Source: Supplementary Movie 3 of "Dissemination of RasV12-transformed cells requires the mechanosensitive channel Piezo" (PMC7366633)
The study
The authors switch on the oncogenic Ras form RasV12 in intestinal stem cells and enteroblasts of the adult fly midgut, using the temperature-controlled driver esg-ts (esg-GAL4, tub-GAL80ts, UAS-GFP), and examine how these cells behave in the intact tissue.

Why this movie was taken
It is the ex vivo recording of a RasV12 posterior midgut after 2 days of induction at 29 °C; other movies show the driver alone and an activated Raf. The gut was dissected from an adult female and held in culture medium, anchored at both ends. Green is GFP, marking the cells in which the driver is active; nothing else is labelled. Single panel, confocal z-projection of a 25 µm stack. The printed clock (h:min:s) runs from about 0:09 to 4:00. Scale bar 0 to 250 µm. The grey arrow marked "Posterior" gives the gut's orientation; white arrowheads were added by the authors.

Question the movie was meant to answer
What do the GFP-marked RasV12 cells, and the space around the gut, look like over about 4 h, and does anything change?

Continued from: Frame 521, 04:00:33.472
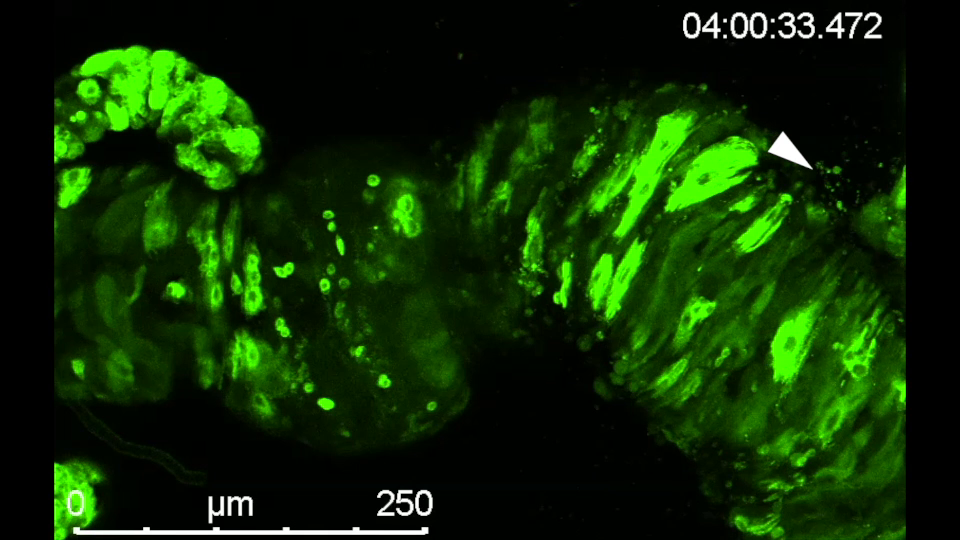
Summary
Intestinal stem cells and enteroblasts normally renew the midgut from the base of the epithelium, inside a basement membrane and visceral muscle. After two days of RasV12, the GFP-marked population ranges from round cells about 10 µm across to large cells with GFP-poor nuclei, probably enteroblasts growing toward an enterocyte-like state.

For the first 70 min the main tissue movement is mechanical: the wall sinks into its bend, carrying neighbouring cells together. The drift then slows, reaching roughly 80 to 95 µm in total on the outer curve and posterior limb, probably through muscle tone or explant settling.

Against that background one slender inner-curve cell blebs for over three hours. Bumps appear on its flank by 24 to 27 min, grow into a lobe by 42 min, and extend and retract within minutes. A bead of 3 to 4 µm probably pinches off at 2:22 to 2:29, and a body of 5 to 6 µm at 3:23, matched by an equal loss of area from the cell, which stays in place. The authors' close-up of this cell calls these blebs and extra-large vesicles. A body of about 4 µm leaves the limb junction from 2:47, and from 3:48 a loose group spreads outside the anterior limb. Most marked cells stay in the epithelium, with no clear division.

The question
The movie shows that RasV12 cells change without most of them moving. They keep their places for 4 h, but a few bleb and shed pieces, and the space around the gut gains small GFP-positive bodies. That space is nearly empty at 0:09 and 0:27. At 2:50 one body stands about 10 µm outside the junction and drifts to nearly 50 µm by 4:00; at 4:00 a group, mostly 2 to 5 µm, lies 25 to 30 µm beyond the anterior limb. The slender cell is the only parent that can be followed, and its piece stays beside a neighbour in projection, so exit through basement membrane and muscle is not shown. No comparable bead clusters are apparent in the authors' driver-only gut, whose display is darker. No whole cell leaves here; in another recording of the study a blebbing RasV12 cell about 12 µm wide does detach. Without membrane, muscle or death markers, vesicle release, dying fragments and explant damage cannot be fully separated, and loss into the lumen might be missed.

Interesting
1. A compact marked cell near the top of the outer curve gains beads a few micrometres across around its edges (0:42, 2:38 and 4:00), while a core remains. It could be blebbing like the slender cell, or dying. I am moderately sure of the change and unsure of the cause. Membrane and actin reporters with a live caspase sensor would separate these.

2. Large marked cells dominate the bend and anterior limb, whereas the middle of the posterior limb holds mostly small round ones. Regional niche signals, or the stem cell to enteroblast ratio, could set the response to Ras. The pattern is clear in this gut, but one gut cannot establish it. Delta and Su(H) reporters with DNA content, mapped by region, would test it.

3. Small round bodies in the posterior limb look more numerous at 4:00 than at 0:09. Many appear in the first hour as the dim epithelium over them fades, so a change of imaged depth is the likeliest cause; fragments in the wall or lumen remain possible. My confidence is low. Individual optical sections with a luminal dye and nuclear marker would decide.

